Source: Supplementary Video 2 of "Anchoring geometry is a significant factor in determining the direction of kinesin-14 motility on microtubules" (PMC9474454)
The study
The authors make single-headed kinesin-14 motors that differ in whether the attachment tag (biotinylated avi-tag, "BP") is at the N- or C-terminus, and test in vitro how they move on microtubules. No cells are filmed.

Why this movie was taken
Here the microtubules (porcine tubulin, Cy5-labelled) are fixed to the glass and streptavidin quantum dots (QDs), each coated with several motors, are free to move in 3 mM ATP. Microtubules are polarity-marked: bright segment at the minus end, dim segment toward the plus end; printed − and + mark the ends. The file shows a "Microtubule" view (first frame) and a "Quantum dot" view (last frame) of the same panel layout. Top row, N-terminal tag: a BP-Ncd325 (fly), c BP-Kar363 (budding yeast), e BP-KlpA398 (Aspergillus), g BP-NcdRan14 (Ncd with 14 random residues inserted between neck-helix and catalytic core). Bottom row, C-terminal tag: b, d, f, h, same motors. Panels d and f have no footage ("ND", not determined). QD panels play at ×20. Fluorescence microscopy, 24 °C. Scale bar length and real duration not known here.

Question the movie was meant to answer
Do the QDs move along the microtubules, and if so toward which end, for each motor and tag position?

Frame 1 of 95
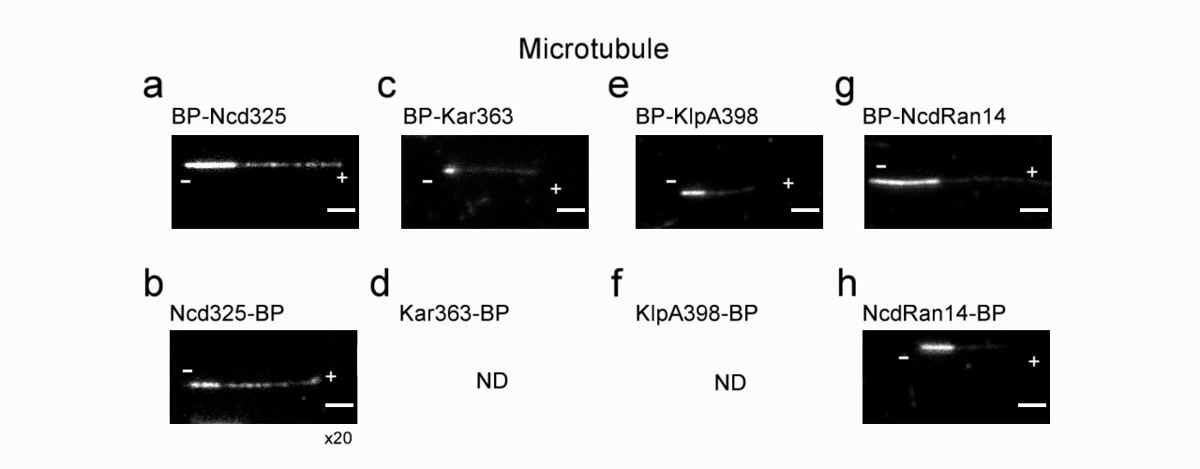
Each track here is a single polarity-marked microtubule, a polymer of αβ-tubulin whose subunits all point the same way, giving motors a directional rail. In all six filmed panels a strongly Cy5-labelled segment lies at the minus end and a dimmer extension runs toward the plus end; in the Kar363 panel the bright part is little more than a spot, but polarity is still readable.

Kinesin-14s bind and hydrolyse ATP in a catalytic core preceded by a neck-helix. In other work, most native kinesin-14s move toward the minus end, and the neck is thought to swing like a lever arm (PMC2922096). Full-length KlpA is an exception, walking plus-ward on single microtubules with the help of an N-terminal tail (PMC5216134) that the KlpA398 construct probably lacks. The motors here have one head, so none can walk hand-over-hand; several sharing a quantum dot could keep it attached while each contributes strokes.

Tag position decides which part of the motor pulls the dot. An N-terminal tag should pass force through the neck, whereas a C-terminal tag anchors the core's other end and probably leaves the neck unloaded. The random insert in NcdRan14 tests whether neck and core must be directly coupled.

For now only the rails are visible. This view shows no quantum dots, so it says nothing yet about binding or direction, and Kar363-BP and KlpA398-BP, not determined, will remain untested here.

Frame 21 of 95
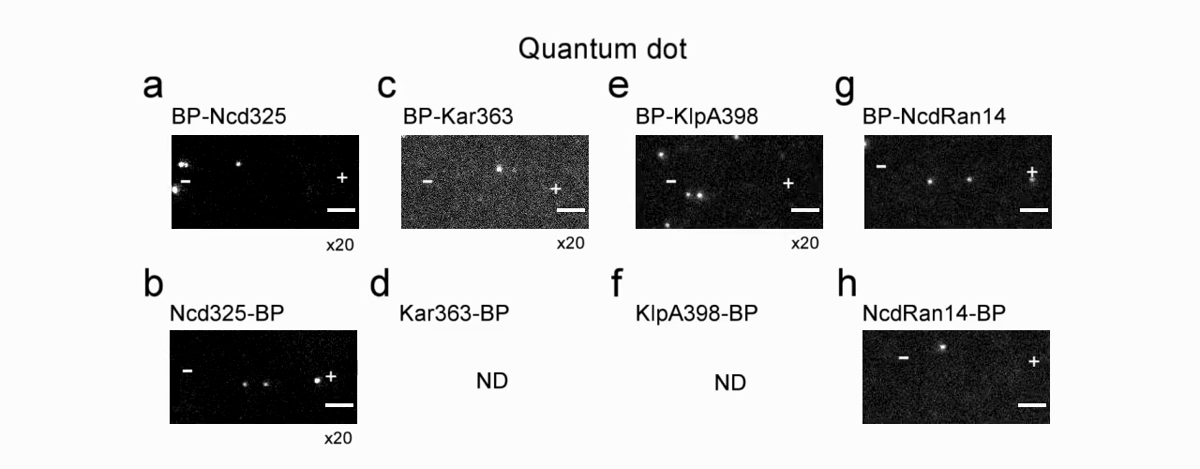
Motor-coated quantum dots are now associated with microtubules in all six filmed assays. Laid over the earlier microtubule view, at least one dot lies along each filament's path. In 3 mM ATP a single head should spend part of each cycle weakly bound or detached, so several heads sharing a dot probably keep it near the lattice while individual heads let go. Dots off the filament in the Ncd325 and KlpA398 N-terminal assays are probably stuck to the glass and could serve as stationary references.

The dots occupy different places: BP-Ncd325 has a close pair at the minus end and another dot further along, Ncd325-BP has two mid-filament and one near the plus end, and BP-KlpA398 has two on the minus-end segment. This fits opposite transport by the two Ncd tags, but chance landing would explain it equally well. The view has switched from microtubules to dots, so this single snapshot shows association, not movement or direction.

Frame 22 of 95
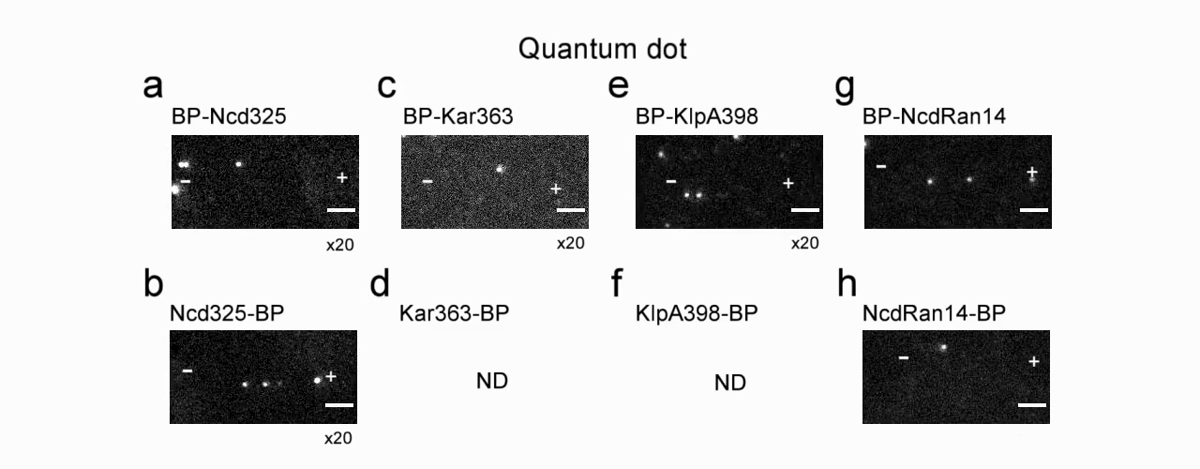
The motor-coated dots stay bound but make no resolvable progress over this single step. With BP-Ncd325, the pair at the minus end and the dot further along hold their places. With Ncd325-BP, the two mid-filament dots and the one near the plus end do too. Any shifts in the Kar363, KlpA398 and NcdRan14-BP assays are too small to give a direction. The BP-NcdRan14 view repeats the same image, so its stillness says nothing about the motors. Continued binding in 3 mM ATP fits several heads sharing each dot, but it does not distinguish slow transport from heads that hold on without stepping, or from dots stuck to the glass.

A faint spot appears just plus-ward of the middle Ncd325-BP dot, and one beside the BP-Kar363 dot fades. Brief binding could explain both, but so could quantum-dot blinking, so neither counts yet as landing or release.

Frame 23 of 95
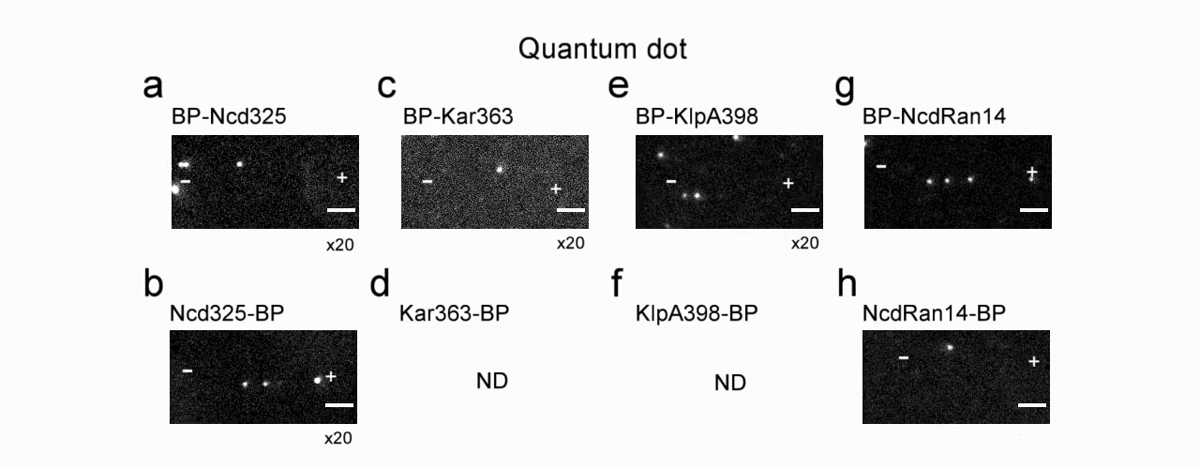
The NcdRan14-BP dot is now displaced along its microtubule toward the plus end, by about a fifth of the scale bar, the first shift here large enough to give a direction. Its motors are tagged at the C-terminus, so the core probably pulls the dot without force passing through the neck. That would let the core drive plus-ward motion even with the random insert separating it from the neck. The move is one abrupt jump, however, which a slip by weakly bound heads or a break in the recording could also give, so the dot must keep going the same way to count as transport.

BP-NcdRan14 gains a third dot between its two mid-filament dots, which hold their places. It has probably landed from solution, though a dark quantum dot switching back on would look the same, and this panel's display also changes at this step. The faint spot beside the middle Ncd325-BP dot has nearly gone, consistent with brief binding or blinking.

Both dots of the BP-KlpA398 pair edge minus-ward for a second step while off-filament dots keep their places, about a tenth of the scale bar in all. This is a first hint of minus-end transport, still too short to call. BP-Ncd325, BP-Kar363 and the main Ncd325-BP dots make no resolvable progress.

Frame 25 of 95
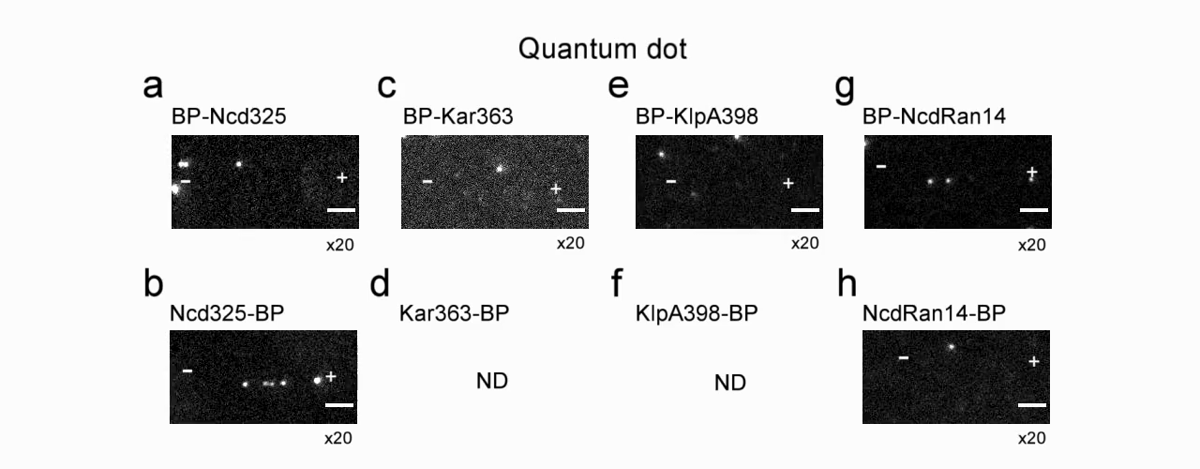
Motor-dot binding looks reversible over this interval, and BP-KlpA398 gives a first sign of transport. The more plus-ward of its two dots keeps edging minus-ward, by about an eighth of the scale bar, as it has at every observation so far, while its partner holds and the off-filament dots stay put. The partner then vanishes in one step, and the moving dot leaves only a faint trace slightly further along its path. The heads on each dot may have all been detached at once, but near-simultaneous dimming of two dots could also be blinking or a jump in the recording.

BP-NcdRan14 loses its plus-ward mid-filament dot, and the other two stay put. Ncd325-BP gains two dots between its stationary middle dot and the plus end, probably landings, though dark dots switching on remain possible.

The NcdRan14-BP dot creeps slightly plus-ward, in the same direction as before but far less than the earlier shift. That is consistent with core-driven transport but still does not exclude diffusion. BP-Ncd325 and BP-Kar363 show no resolvable progress.

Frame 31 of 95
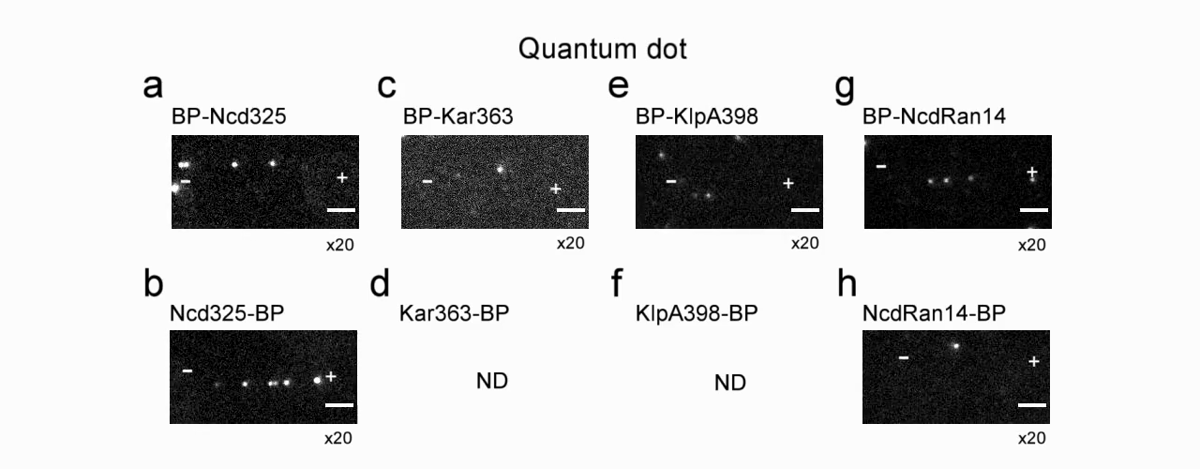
Transport now looks directional, and it runs opposite ways for the two Ncd tags. The isolated BP-Ncd325 dot creeps steadily toward the minus end, by roughly a sixth of the scale bar. The more plus-ward mobile dots of Ncd325-BP and the single NcdRan14-BP dot creep a similar distance toward the plus end. The minus-end BP-Ncd325 pair and two Ncd325-BP dots stay put, so drift cannot explain these shifts. Slow, persistent creep favours many small strokes from several heads over free diffusion. Pulling through the neck probably gives minus-ended motion, whereas pulling through the core gives plus-ended motion, which NcdRan14-BP shows does not need direct neck–core coupling.

A bright BP-KlpA398 dot lands and edges minus-ward, then dims as a second faint spot appears; this is suggestive only. BP-NcdRan14 shows a third dot again, so its earlier loss may have been blinking; its middle dot shifts barely minus-ward. BP-Ncd325 gains a plus-ward dot, probably a landing. BP-Kar363 makes no clear progress.

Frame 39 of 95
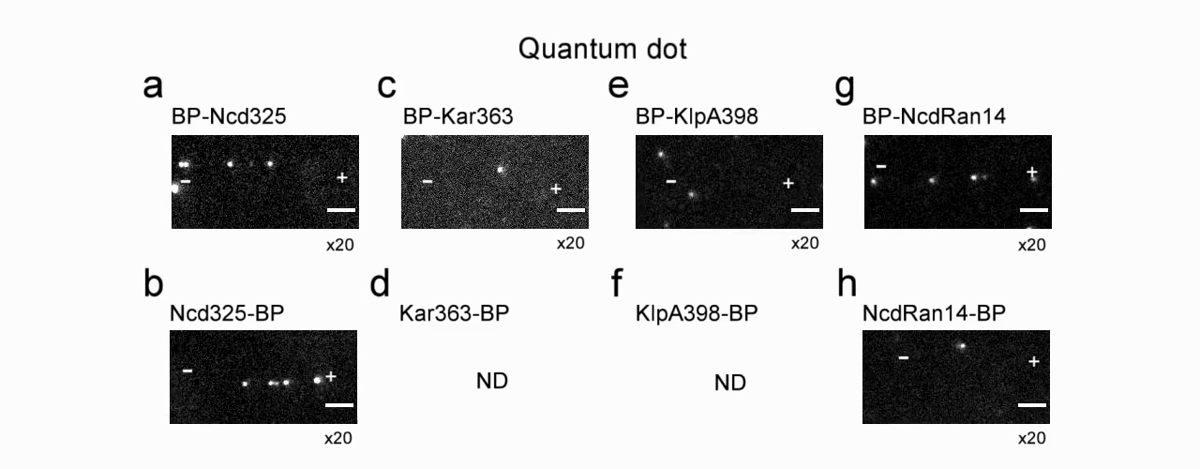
BP-KlpA398 motors now drive clear minus-end-directed transport. Once their dot brightens again, it advances at every observation, slightly more than half the scale bar in all. Nearby off-filament dots stay put, so drift is excluded, and several heads probably add small strokes through their necks without letting go together.

The NcdRan14-BP dot continues steadily the other way, about a quarter of a scale bar plus-ward, with no clear reversals, strengthening core-driven transport over diffusion. Two BP-NcdRan14 dots also edge plus-ward, barely resolvably. If this persists, an insert that uncouples neck from core would remove minus-end bias even when the neck carries the dot. The dot between them, however, slips slightly further minus-ward before it disappears through detachment or blinking. Opposite small shifts on one filament would also fit weakly bound heads that diffuse.

Two mid-filament BP-Ncd325 dots creep slightly minus-ward. The Ncd325-BP dots pause after their earlier plus-ward creep, so that motion is intermittent. The main BP-Kar363 dot remains bound but immobile, perhaps stuck or very slow, while a faint spot flickers at the minus end.

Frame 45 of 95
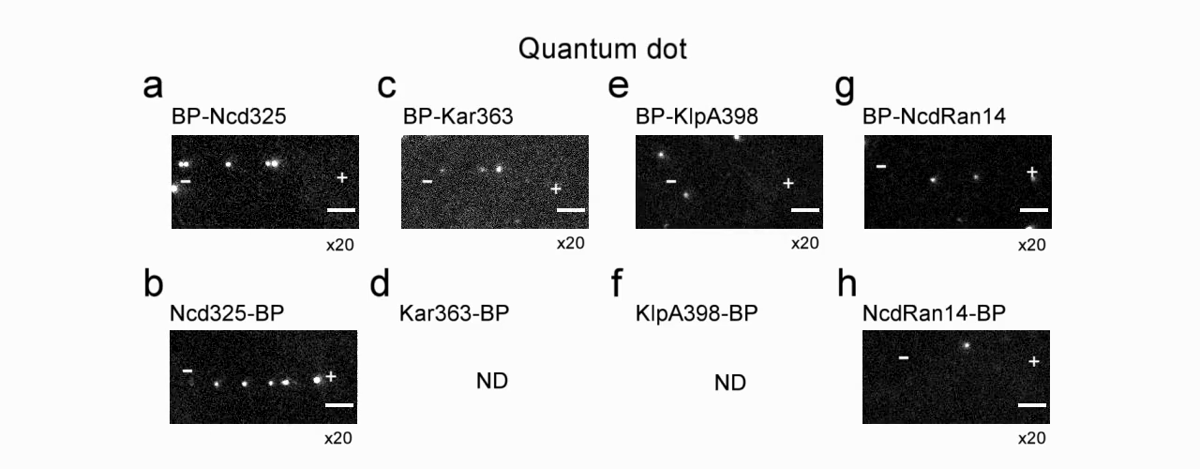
The KlpA398 and NcdRan14-BP motors keep transporting their dots in opposite directions, which is now the clearest evidence that bound heads are stepping rather than just holding on. The BP-KlpA398 dot dims once but resumes along the same path, ending about a fifth of a scale bar nearer the minus end. The NcdRan14-BP dot creeps steadily about a sixth of a scale bar plus-ward.

Pulling on the core of unmodified Ncd also gives plus-end transport here. One dimmer Ncd325-BP dot leaves the side of its neighbour and advances about a quarter of the scale bar plus-ward, closing on the next dot, while the dots on both sides of it stay put, so drift is excluded. Another Ncd325-BP dot appears on the minus-ward side, probably a landing.

Both mid-filament BP-NcdRan14 dots again edge barely plus-ward. This modestly supports the idea that the insert removes the neck's minus-end bias, although a dot that had appeared close to the minus end is gone again. BP-Ncd325 gains a dot just plus-ward of an existing one, probably a landing, and both drift slightly minus-ward.

The bright BP-Kar363 dot shifts minutely minus-ward, still too little to call. Of two faint dots minus-ward of it, the one near the minus end flickers at a fixed place, suggesting blinking or repeated weak binding.

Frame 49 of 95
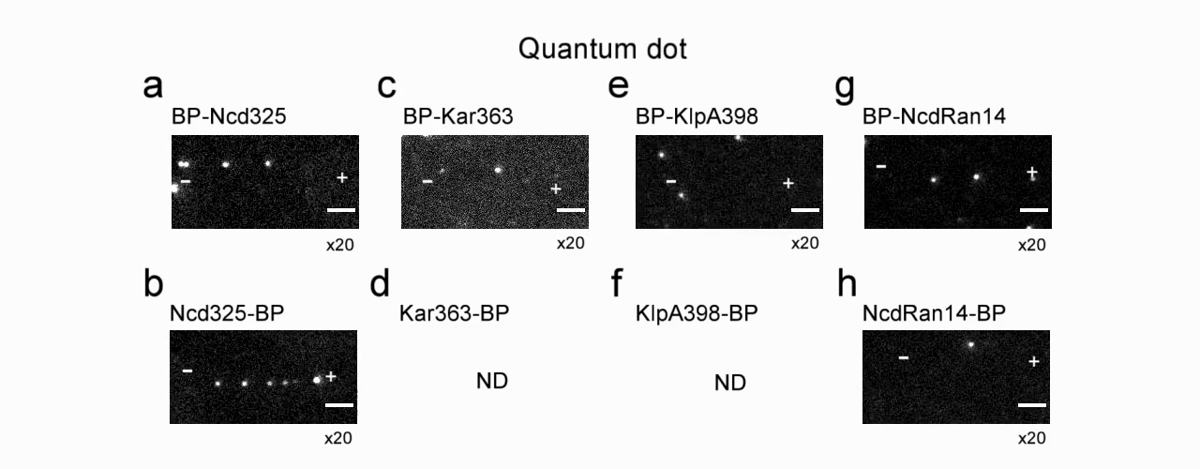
The KlpA398 and NcdRan14-BP motors keep driving their dots opposite ways, each by about a sixth of a scale bar. BP-KlpA398 goes minus-ward and dims briefly without leaving its path, whereas NcdRan14-BP goes plus-ward without a clear reversal. Such continuity suggests that enough heads on each dot stay engaged to let the others detach and rebind.

Other dots are less secure. The recently arrived plus-ward BP-Ncd325 dot fades and is lost, while its neighbour remains and the dot nearer the minus end creeps slightly minus-ward. The fainter BP-Kar363 dot beside the bright one disappears, and a spot flashes once plus-ward of the BP-KlpA398 dot. Few engaged heads could explain such short binding, but blinking remains possible.

Ncd325-BP dims mid-filament, probably because one of two overlapping dots is lost or goes dark, without convincing transport. BP-Kar363's bright dot and both BP-NcdRan14 dots barely move, so the proposed loss of minus-end bias gains no real support here.

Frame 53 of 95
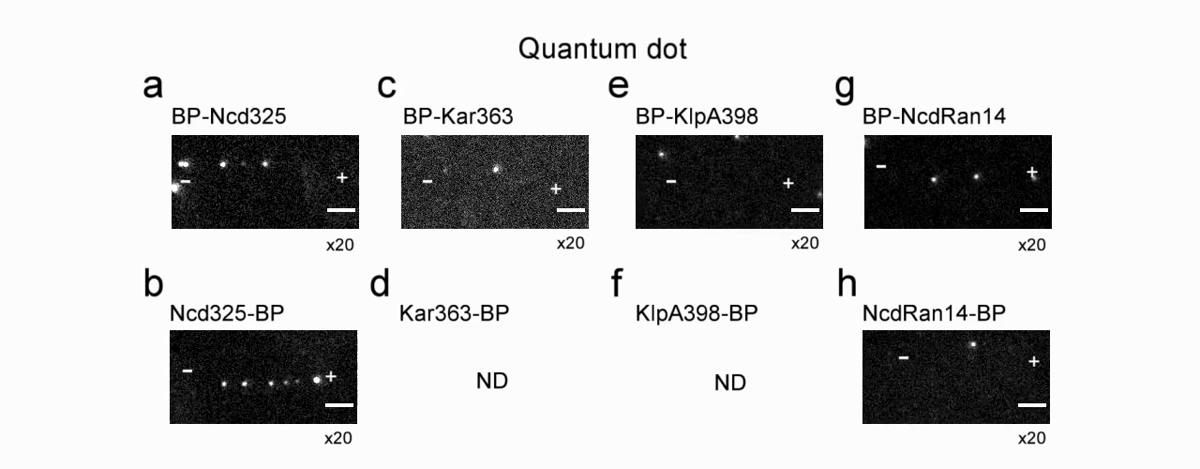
Ncd325-BP motors show plus-end-directed transport by another, isolated dot. The dot that landed on the minus-ward side creeps plus-ward at every observation, by about a fifth of the scale bar, while its neighbours, including the large dot near the plus end, barely move, so drift is excluded. With a second dot of this kind moving the same way, one unusual particle is an unlikely explanation. Pulling on the core probably turns each head's stroke plus-ward, while the stationary dots may have heads that cannot cycle or be stuck.

With the tag on the neck, both mid-filament BP-Ncd325 dots edge minus-ward by roughly a tenth of a scale bar, and a faint third spot appears between them. The BP-Kar363 dot shifts a little less; its repeated small shifts now lean minus-ward, though not yet securely. The faint spot near its minus end moves slightly the other way, so drift does not explain them.

The BP-KlpA398 dot goes dark, returns on its path, then disappears again. That first return fits blinking better than release, but the final loss remains ambiguous. NcdRan14-BP creeps slightly plus-ward; a second dot beside it appears once and is gone, either brief binding or blinking. BP-NcdRan14 stays essentially still.

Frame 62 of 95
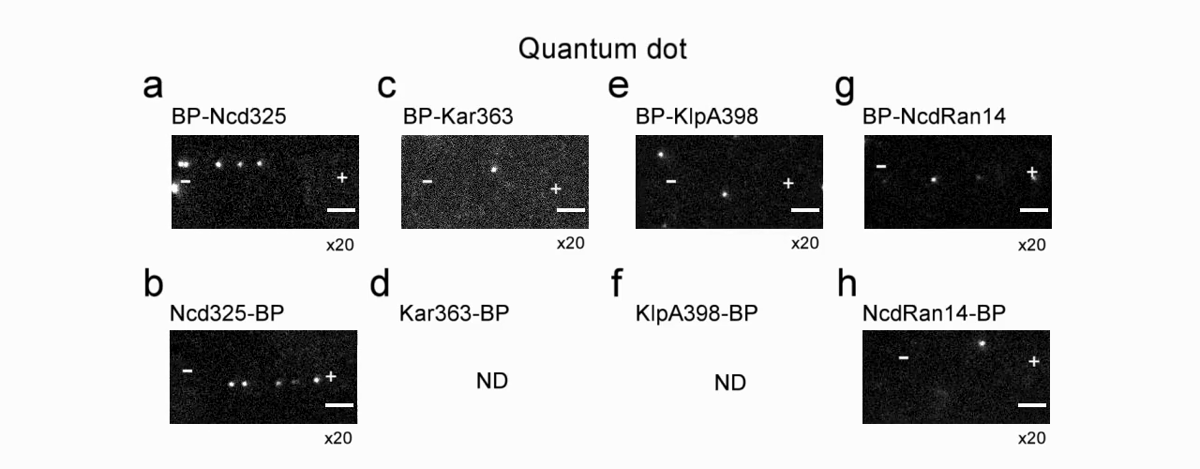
The N-terminal and C-terminal Ncd tags now give opposite transport by several dots at once. Two bright Ncd325-BP dots, including the one tracked earlier, advance plus-ward by about a quarter of the scale bar, while the dot between them stays put. A dimmer Ncd325-BP signal further along shifts about as far the same way as it fades. Both bright mid-filament BP-Ncd325 dots creep minus-ward by about a fifth, past a stationary end pair, and the faint spot between them brightens into a third dot. Neighbours on one filament thus behave differently, probably because they carry different numbers of active heads.

The NcdRan14-BP dot moves a third of a scale bar plus-ward without pausing, as expected if the core drives it. With the tag on the neck, one BP-NcdRan14 dot stays fixed and the other, flickering, edges plus-ward by about a tenth, still too little to establish direction.

A bright BP-KlpA398 dot appears mid-filament, plus-ward of a faint flash on the path, so it is probably a new landing; it is already edging minus-ward. The large Ncd325-BP dot near the plus end dims in place, through partial loss or blinking. BP-Kar363 barely shifts minus-ward.

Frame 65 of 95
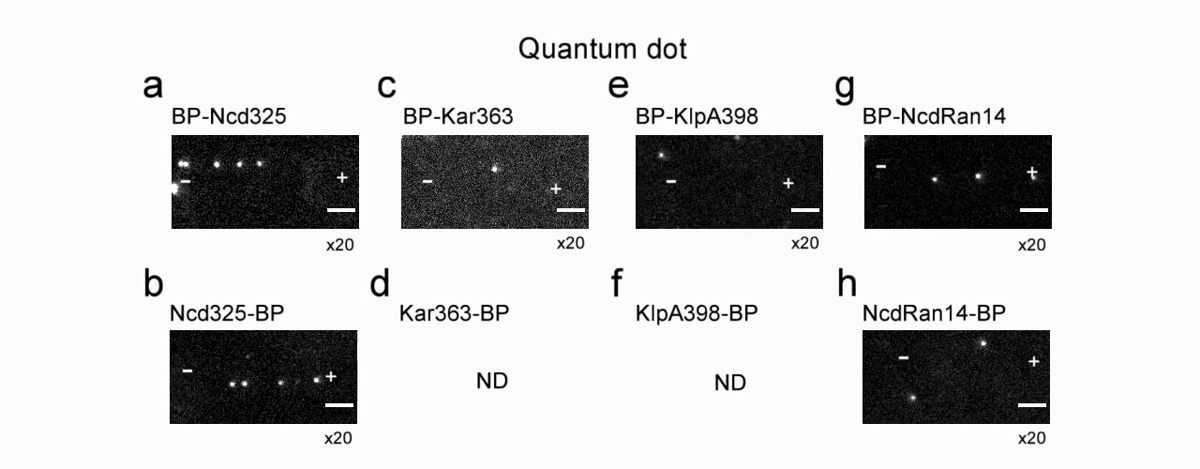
Motor-dot attachment changes more than position over this short interval. The BP-KlpA398 dot holds on for two more observations, edging barely minus-ward, then vanishes while its off-filament neighbour persists. Its heads may all have detached at once, but this assay has already shown a dot return on its path, so blinking remains possible.

The flickering plus-ward BP-NcdRan14 dot brightens sharply and then holds its place, as does its partner, which dims and recovers. Recovery without displacement favours blinking over release and rebinding, and the halt weakens the plus-ward trend I noted earlier. Heads whose neck is uncoupled by the insert may bind without producing net motion.

NcdRan14-BP and one Ncd325-BP dot creep minutely plus-ward, and the BP-Ncd325 dot nearest the stationary end pair creeps minutely minus-ward, consistent with their earlier directions. A faint Ncd325-BP dot nearly disappears. A new NcdRan14-BP dot appears well away from the marked filament, but on the line of a faint second microtubule that the tubulin view shows there, so its motors have probably bound that lattice. BP-Kar363 makes no minus-ward progress.

